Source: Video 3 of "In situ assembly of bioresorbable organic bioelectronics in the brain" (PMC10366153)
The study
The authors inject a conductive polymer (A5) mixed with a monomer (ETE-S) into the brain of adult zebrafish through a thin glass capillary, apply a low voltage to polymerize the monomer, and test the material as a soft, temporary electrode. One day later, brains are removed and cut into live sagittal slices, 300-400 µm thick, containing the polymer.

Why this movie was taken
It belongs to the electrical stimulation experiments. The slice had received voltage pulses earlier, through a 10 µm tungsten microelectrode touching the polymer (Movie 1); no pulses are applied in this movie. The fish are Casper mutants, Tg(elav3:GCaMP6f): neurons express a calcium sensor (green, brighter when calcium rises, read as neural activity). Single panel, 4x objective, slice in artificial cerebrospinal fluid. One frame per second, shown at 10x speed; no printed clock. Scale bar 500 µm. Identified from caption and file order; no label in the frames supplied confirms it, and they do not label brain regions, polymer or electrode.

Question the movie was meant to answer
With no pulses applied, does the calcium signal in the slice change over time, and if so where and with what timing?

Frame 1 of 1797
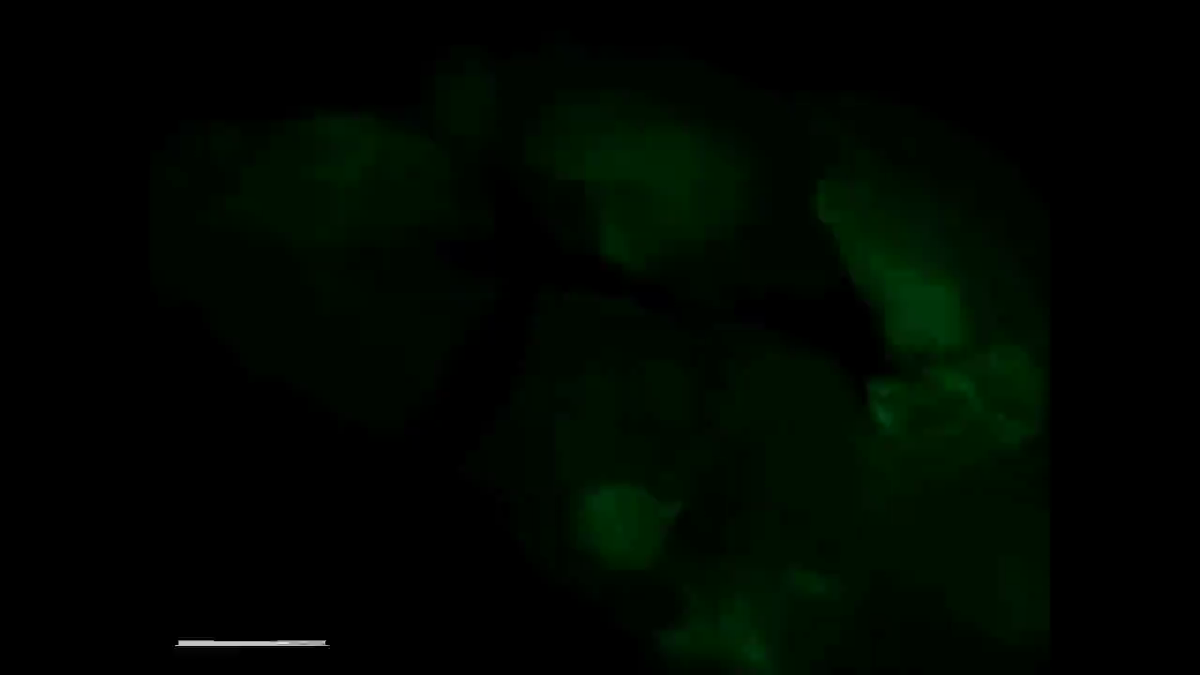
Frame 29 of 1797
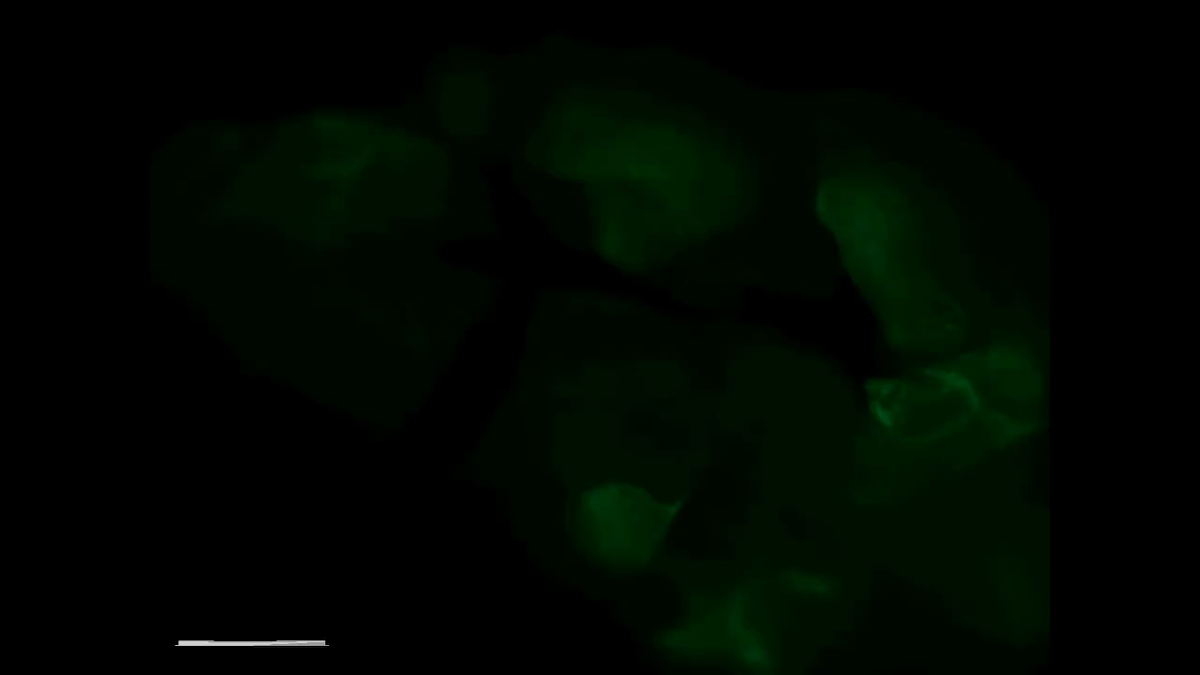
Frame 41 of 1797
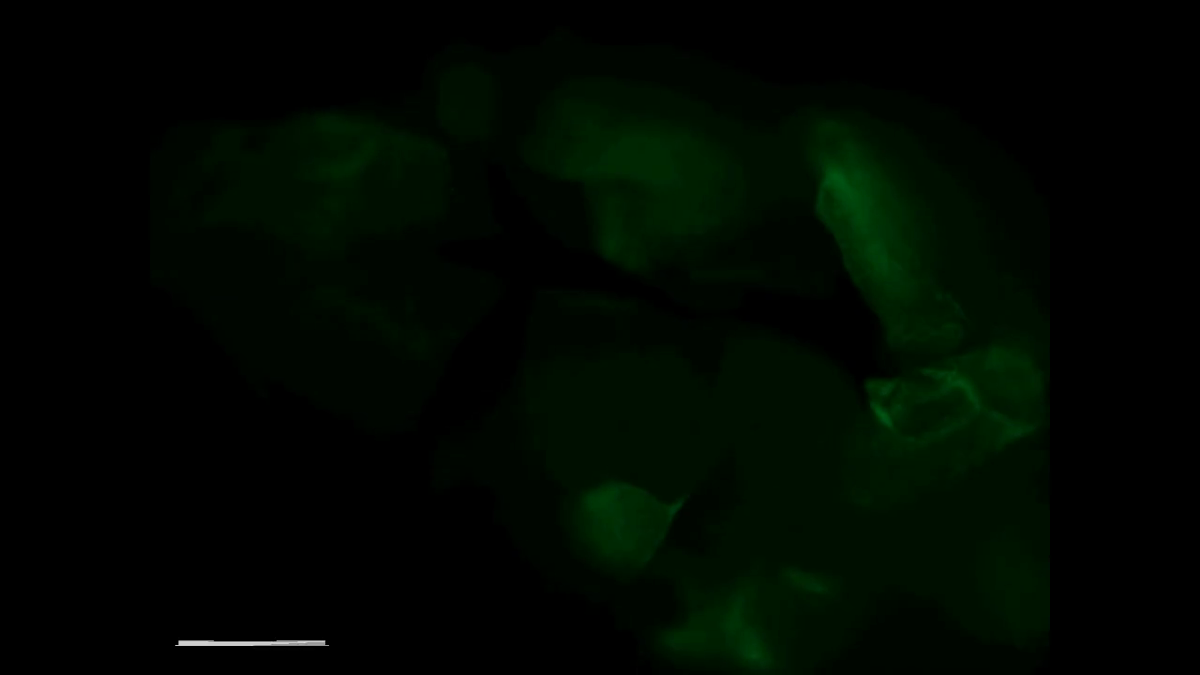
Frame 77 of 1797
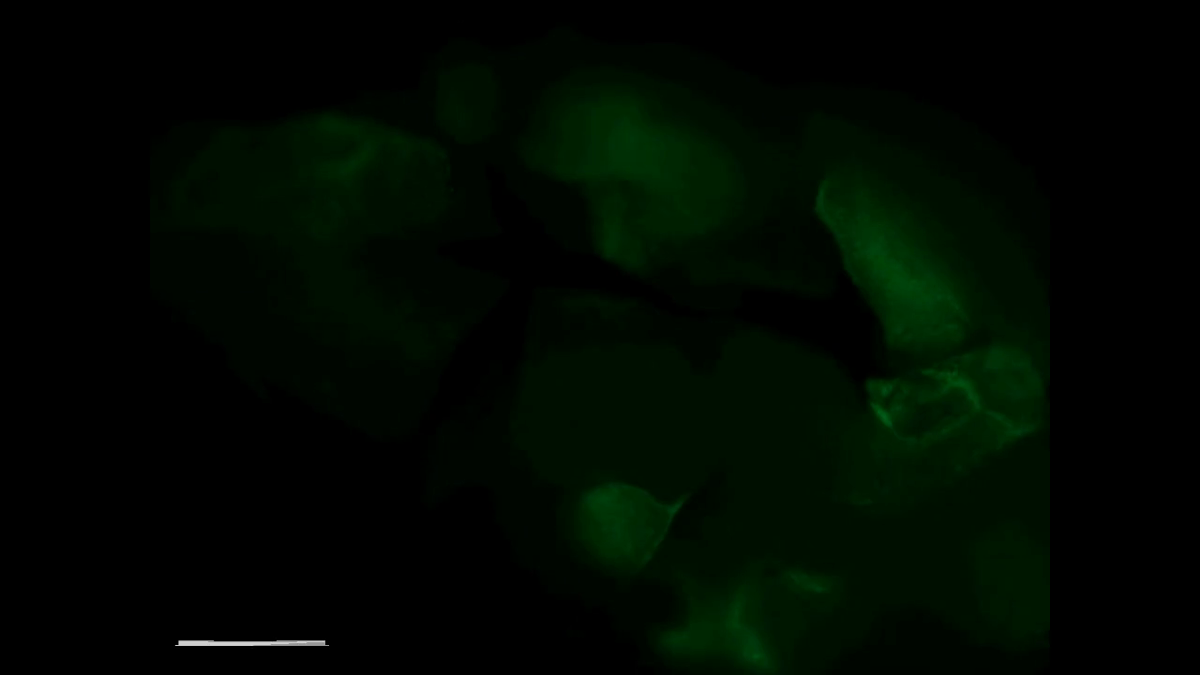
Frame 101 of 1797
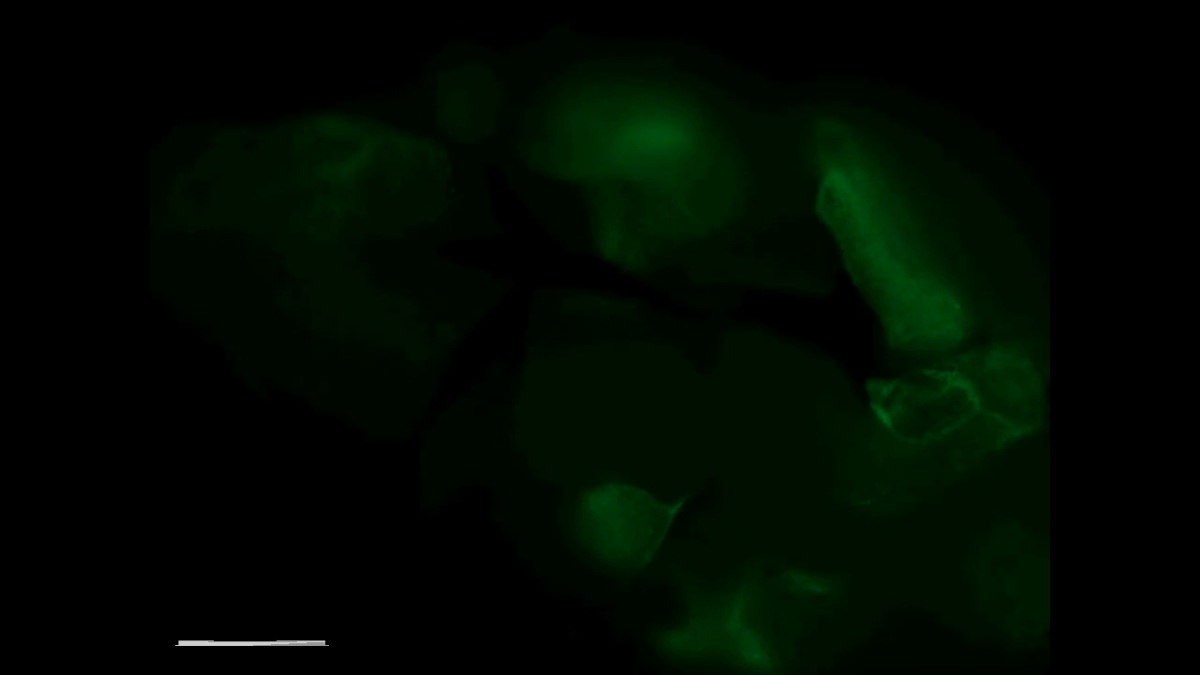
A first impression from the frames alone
Two neighbouring cerebellar groups burst on separate slow clocks that both quicken as the bursts shrink. Seen: 41 shows the tectal end bright alone, 77 the hindbrain end with the tectal end dim, 101 both together. Notes give tectal-end gaps of 18-21 s shortening to about 10 s and hindbrain-end gaps of 26-30 s shortening to about 20 s, with falling swings and little change in mean signal. A simple loss of excitability would be expected to lengthen the gaps. Inference: less refractoriness after smaller bursts, or break-up of each group into smaller groups that burst out of phase, could give quickening with shrinking. Such seconds-scale, independent domains within one cerebellar band, after stimulation, are not explained by the background.

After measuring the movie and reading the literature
Two ends of one fish brain band pulse differently
In one slice of adult zebrafish brain left unstimulated, the two ends of one midbrain band (the torus longitudinalis) pulsed at different slow rates, about every 19 s and 28 s, and in this single episode both sped up as the pulses shrank and died out by about 210 s.

This is one episode in one slice; 0 of 3 other movies repeat it. Tests of cause and mechanism (spikes, single cells, blockers, a cut between the ends) cannot be run here, and the test of independence is too small to settle the matter.

The band the first reader called cerebellum is the torus longitudinalis. The authors' figure marks it TL and the dome beside it corpus cerebelli. It is a ridge beneath the tectum, made mostly of granule cells.

In the first 200 s both ends pulse strongly. The upper end peaks every 17-19 s for four gaps, then mostly every 8-12 s. The lower peaks at 29, 27 and 26 s, then about every 19-22 s. Shifting the measuring box does not change the periods. The kymograph and period map show two domains with a sharp border, though one early burst spreads between them. The upper end speeds up about 25 s before the lower. Drift is below a pixel in this interval, and control regions vary about 18- to 50-fold less.

Peaks fall and troughs rise. At the upper end the mean is steady; at the lower it climbs at first. Lower-end pauses drop from 20 to 6 s while burst length stays near 10 s. I read this as a passage from bursting to steady firing, as in other burst networks when excitability rises. That is inference.

The reader's two mechanisms fare less well. Within each end one component explains 87-98% of variance until 168 s, so no out-of-phase groups are seen, although synchrony falls later and blur hides single cells. Shorter rests after shorter bursts show a raw correlation at the upper end only, which loses significance once the trend is removed.

'Separate clocks' goes too far. The periods differ early, but late lower onsets tend to follow every second upper onset, and the phase tests give p 0.07 and 0.14 from few events. The band also rises as a whole at 404 s, and stimulation in Movie 1 lights both ends at 3 of 3 pulses.

Movies 1 and 2 are silent between pulses. In Movie 4, 3 of 11 bursts at one end of a band are matched at the other, which supports local domains but not quickening.

The paper calls this firing smaller and stochastic and plots no trace. My searches of open papers found no report of such rhythms here. The kind of behaviour is known; the place and the two-domain form are what remain new. Whether the earlier stimulation caused it is untested.

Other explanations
1. Less refractoriness after smaller bursts (reader; 15%). For: upper burst length against next rest rho 0.73, p 0.007. Against: both trend with time; differenced rho 0.41, p 0.21; lower end rho -0.54, p 0.21. Dependence on amplitude, which also falls with time, was not tested separately.
2. Break-up into groups out of phase (reader; 15%). Against: one component explains 0.98, 0.96, 0.91, 0.87 (upper) and 0.98, 0.98, 0.97, 0.94 (lower) of variance up to 168 s, with a uniform 10 s period in the upper domain. For: synchrony does fall steadily, to 0.73 and 0.84 at 168-208 s and 0.54 and 0.59 at 208-248 s, though the signal is then near noise. Blur at 0.10 NA leaves single-cell desynchrony untested.
3. Transient after light onset or an unrecorded event before frame 1 (12%). For: the cerebellar dome and a spot at the right edge also peak in the first 90 s. Against: no such start in Movies 1 and 2; the spot brightens again at 469 s. The history before frame 1 is unknown.
4. Drug-like disinhibition (under 5%). PTZ figure S4 has much the same view, but no drug is mentioned for Movie 3.
5. Compression, drift, bleaching or flicker as cause of the pulses (under 3%): a check speaks against it. Compression could still alter small late peaks.

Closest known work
Nearest: PMC4846382 (passages opened), pre-Botzinger slices and models. Same: burst frequency rises with excitability, the most excitable cells fire tonically, spiking within bursts falls as burst frequency rises, recovery depends on burst amplitude. Differs: mammalian medulla, mostly model, no two domains, no spontaneous 200 s passage. Left as new: the tissue, and two neighbouring domains with different periods, in one episode.
PMC10366153 (source, opened): same movie and region, called stochastic; no rhythm or domains.
PMC7082427 (passages opened): adult zebrafish TL anatomy; reviews sustained dimming units and saccade-burst units in other fish, segregated by region; no clear regional differentiation in zebrafish TL. No slice rhythm.
PMC7886788 and PMC8788132 (passages opened): TL-tectum wiring and luminance responses; passages found show no slow spontaneous bursts.
PMC6424556 (abstract only): recurrent ictal-like events in larval zebrafish under PTZ.
PMC4908144 and PMC11383233 (openings only): slow bursters in cortical slices; a pump-based burst model.

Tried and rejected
Out-of-phase subgroups inside each end: not seen in pixel blocks until the signal nears noise. Phase locking: neither shown nor excluded. Burst-length-dependent recovery: gone on differencing, absent at the lower end. Drift or global brightness change as cause: not supported. Repeat in Movies 1 and 2: absent. Constant mean at both ends: holds for the upper end only. Continuing quickening at the lower end: stops near 20-22 s on the window measure.

